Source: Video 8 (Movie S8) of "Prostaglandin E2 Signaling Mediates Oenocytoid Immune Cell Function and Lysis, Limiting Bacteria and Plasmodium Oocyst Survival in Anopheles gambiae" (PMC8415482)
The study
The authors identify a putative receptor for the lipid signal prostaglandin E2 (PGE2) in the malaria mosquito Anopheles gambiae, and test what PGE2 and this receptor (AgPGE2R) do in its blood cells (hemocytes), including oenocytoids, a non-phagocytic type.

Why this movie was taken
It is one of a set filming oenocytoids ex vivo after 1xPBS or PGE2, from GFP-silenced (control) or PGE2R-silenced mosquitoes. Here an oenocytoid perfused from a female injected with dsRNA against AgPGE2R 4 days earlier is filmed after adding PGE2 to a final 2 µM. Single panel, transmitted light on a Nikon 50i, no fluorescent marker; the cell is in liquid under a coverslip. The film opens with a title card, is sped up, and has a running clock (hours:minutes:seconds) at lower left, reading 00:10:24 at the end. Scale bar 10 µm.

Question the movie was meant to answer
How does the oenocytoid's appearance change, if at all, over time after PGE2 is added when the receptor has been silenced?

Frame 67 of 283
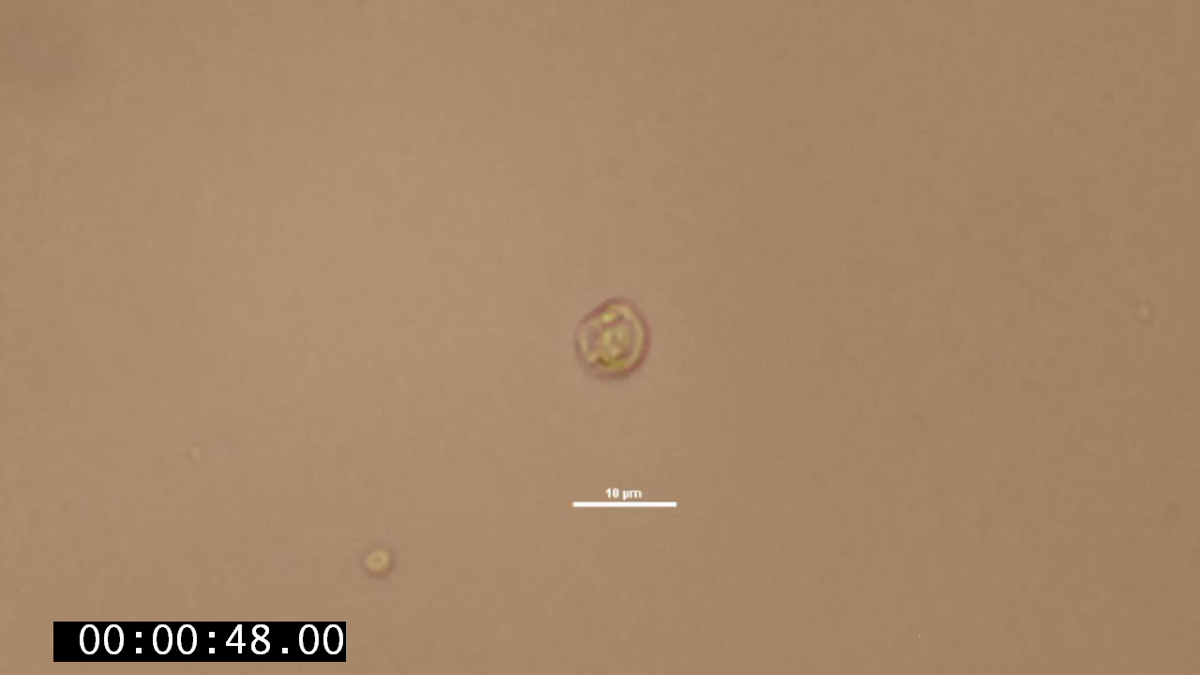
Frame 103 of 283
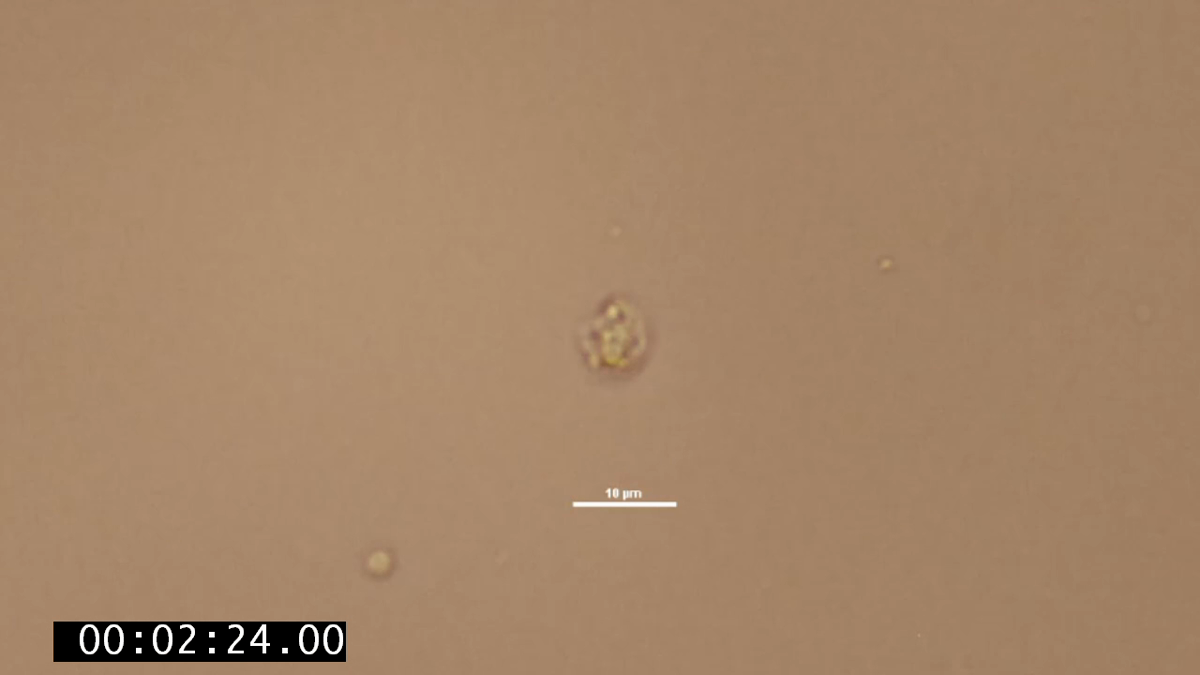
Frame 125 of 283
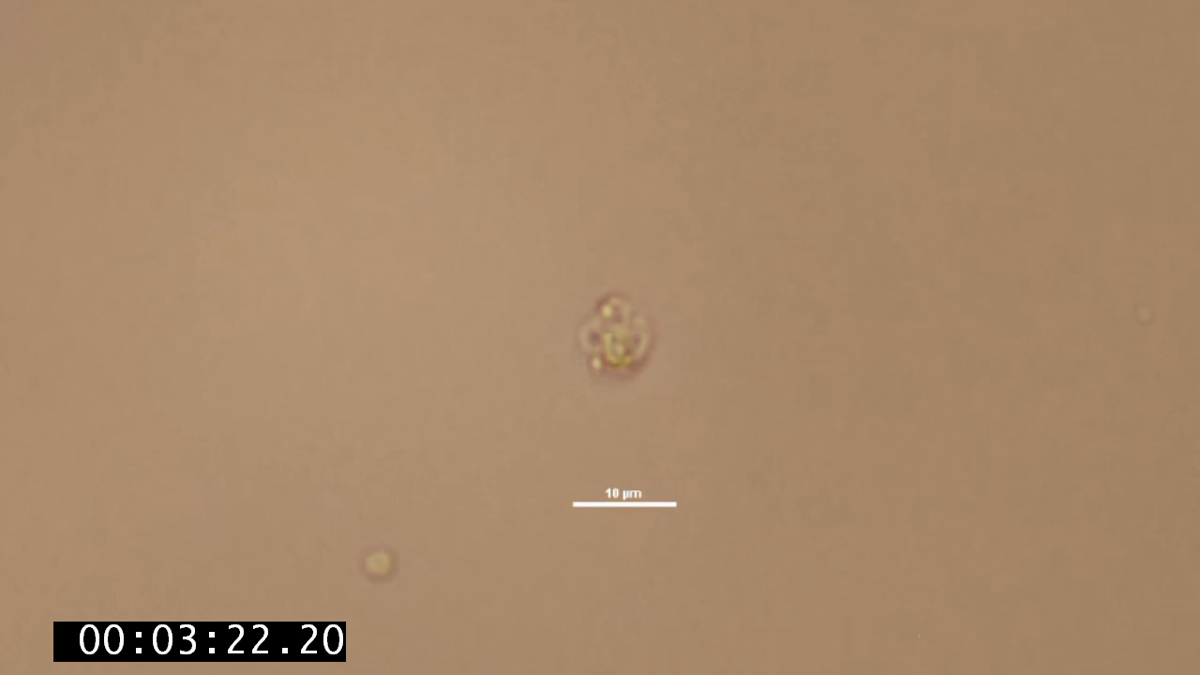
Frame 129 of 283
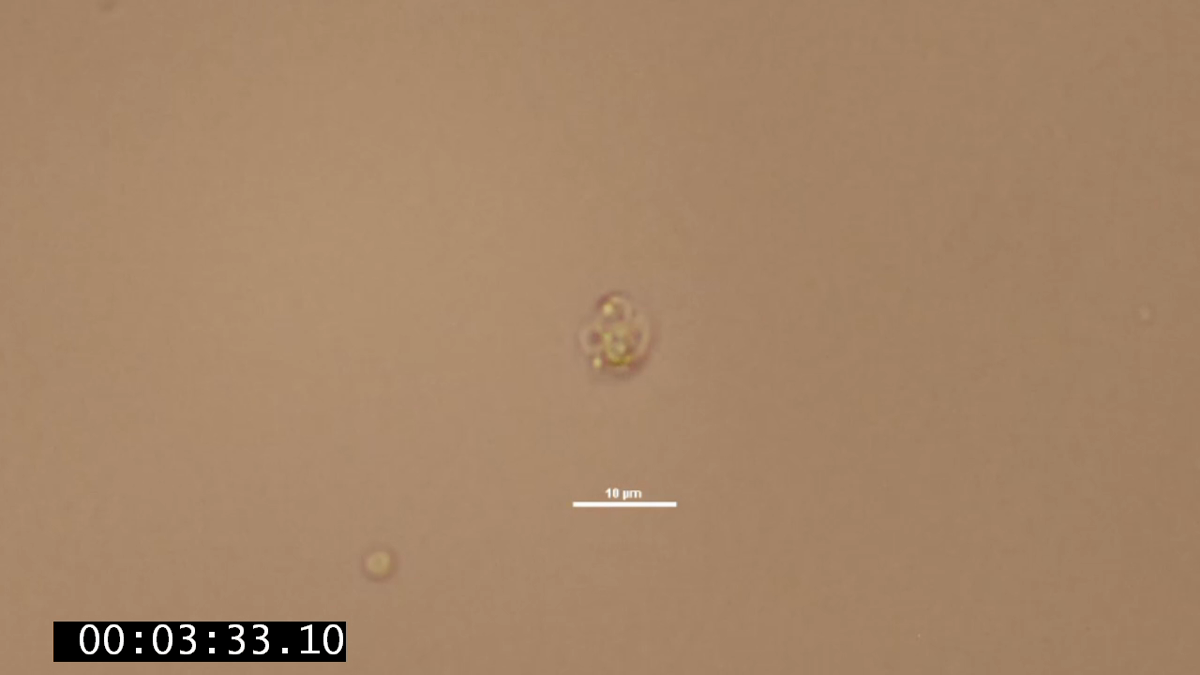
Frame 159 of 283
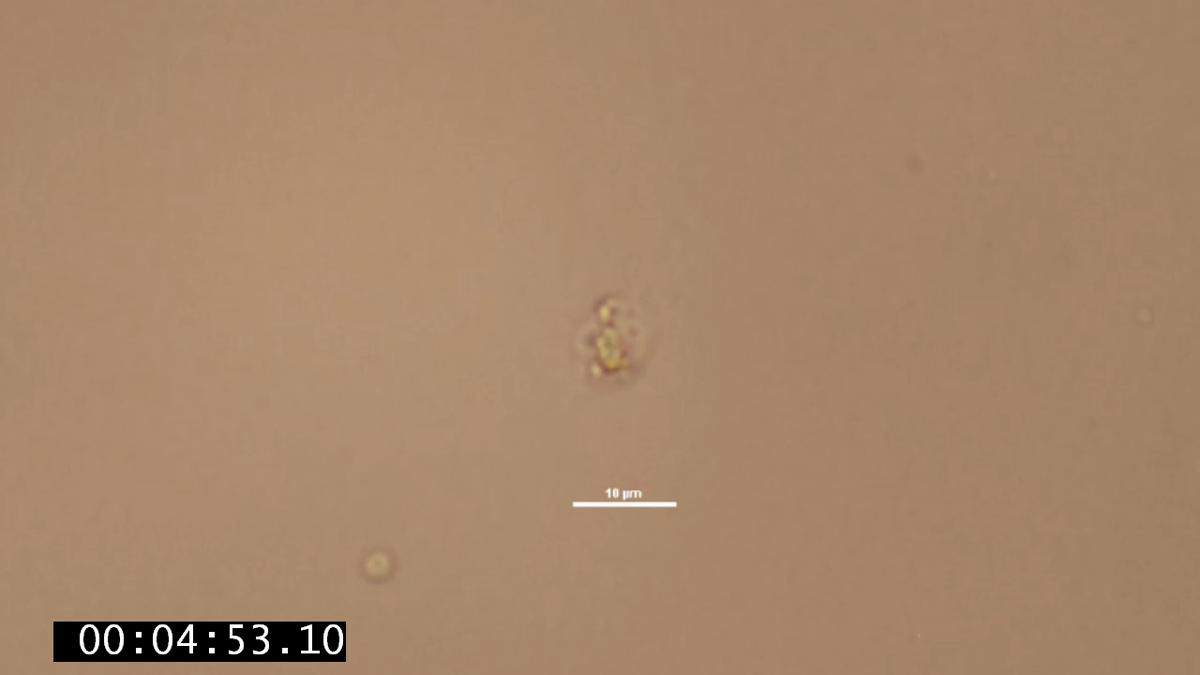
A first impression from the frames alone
The receptor-silenced oenocytoid still becomes permeabilised-looking after PGE2, without a burst. Seen: at 48 s the cell is rounded with a nearly continuous dark rim. By about 5 min the rim and peripheral cytoplasm are almost as pale as the medium, and only refractile bodies stand out; there is no recovery by 10 min 24 s. No balloon-like bleb or expelled cloud appears. Known: in Spodoptera, PGE2 drives oenocytoid lysis through its receptor, so a full block should have preserved this cell. Inference: gradual dilution or leakage of soluble protein through a permeable membrane, caused by residual receptor, another PGE2 target, or deterioration outside the body. My notes record late fading in a silenced cell in PBS, so this one cell does not disprove the receptor's role.

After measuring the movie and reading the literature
Receptor-silenced mosquito blood cell still falls apart
One mosquito oenocytoid from a receptor-silenced female loses its dark rim within about five minutes of adding PGE2, which the authors already report as rupture, but the one silenced cell filmed in saline fades too, more slowly.

Oenocytoids carry prophenoloxidases, and in moths PGE2 makes them burst. The film asks whether silencing the candidate receptor protects one such cell. It does not, but the cause stays open: no dye was used and each condition is shown by one cell.

At the start the cell has a nearly complete dark rim around yellowish granules. Over about five minutes the rim and pale cytoplasm fade until granules stand almost alone. Mean rim contrast falls from 0.191 to 0.111 by frames 155-165 and 0.087 at the end, against 0.005 for blank areas. The upper right flank loses about two thirds; the lower left, where granules sit, is unchanged at five minutes.

Focus is the main objection. The rim follows a slowly blurring neighbour particle (correlation 0.88), and no frame after 150 matches the early focus. Between frames 100 and 149 a match is possible: the mean falls only from 0.155 to 0.127, the upper right flank from 0.110 to 0.063. The flank loss is thus supported; part of the late fading is probably blur. Leakage of soluble contents is the likely inference, not an observation.

Across six oenocytoid films, 3 of 3 PGE2 cells and 1 of 3 PBS cells lose their rims. The exception is the silenced cell in PBS (S7): 0.185 to 0.068, and 0.173 to 0.092 in focus-matched frames. It fades more slowly early on than S8, but as far. The GFP-silenced PBS cell (S5) stays stable, so injection alone need not cause fading.

The paper already reports the event. Figure 5F arrows this cell as lysed, the text concludes that lysis is independent of AgPGE2R, and Figure 6 draws an unknown second receptor. A review supports the first reader's premise that Spodoptera lysis uses a receptor, although the source paper cites lepidopteran work for independence; I opened neither set of primary papers.

What is left is a caution. Figure S8 shows only about 30% less receptor protein, and the silenced PBS control fades as well. Residual receptor, another PGE2 target, and deterioration outside the body remain open; the authors themselves suggest injury sensitises these cells. Dye exclusion in many cells under all four conditions would separate them.

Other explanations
Causes of the loss, given that it is real (the probabilities for 1-3 exclude focus):
1. Residual receptor. For: transcript about 0.3 in naive whole mosquitoes and protein about 0.7 in hemolymph (bars read from Fig. S8); a review says receptor dsRNA reduced oenocytoid lysis in Spodoptera. Against: S8 fades at about the same pace as the GFP-silenced S6. About 20%.
2. Another PGE2 target (authors' conclusion). For: S6 and S8 fade, S5 does not. Against: S7 fades in PBS. About 35%.
3. Deterioration outside the body or after injection, without PGE2. For: S7; S8 cell already granular at time 0; authors suggest injury sensitises oenocytoids. Against: S5, also dsRNA-injected, is stable (1 of 2 PBS cells from injected mosquitoes). About 45%.
Separately, focus or display only: for, 0.88 correlation; against, uneven flank loss, partial focus match, steady background. About 10%; shape change or rotation without leakage, about 10%, not tested.

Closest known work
PMC8415482 (opened): same cell and event, reported as receptor-independent rupture. Left as new: only that the PBS silenced control fades as well, which the passages read do not discuss.
PMC7912528 (opened): review citing Shrestha 2011 and 2015, PGE2-driven lysis in Spodoptera through a receptor and an ion cotransporter; same outcome, opposite receptor dependence. Primary papers not opened.
PMC10611922 (opened): pyroptotic mouse macrophages release soluble proteins but keep organelles; a parallel for the retained granules, different cell and trigger.

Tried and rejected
Focus drift as the whole cause in S8: judged unlikely, not excluded after frame 150. Illumination change and repeated frames: rejected. Swelling: not testable. My earlier statement that S7 fades mostly after 6 min was wrong: about half its drop comes before 6.5 min, part of it in steps at refocusing. In S7 raw particle contrast fell 25-33% by a check but was flat (0.048-0.054) by a check, which uses smoothing and a larger box; the focus match rests on the latter. First particle position and automatic cell finding were wrong and dropped.

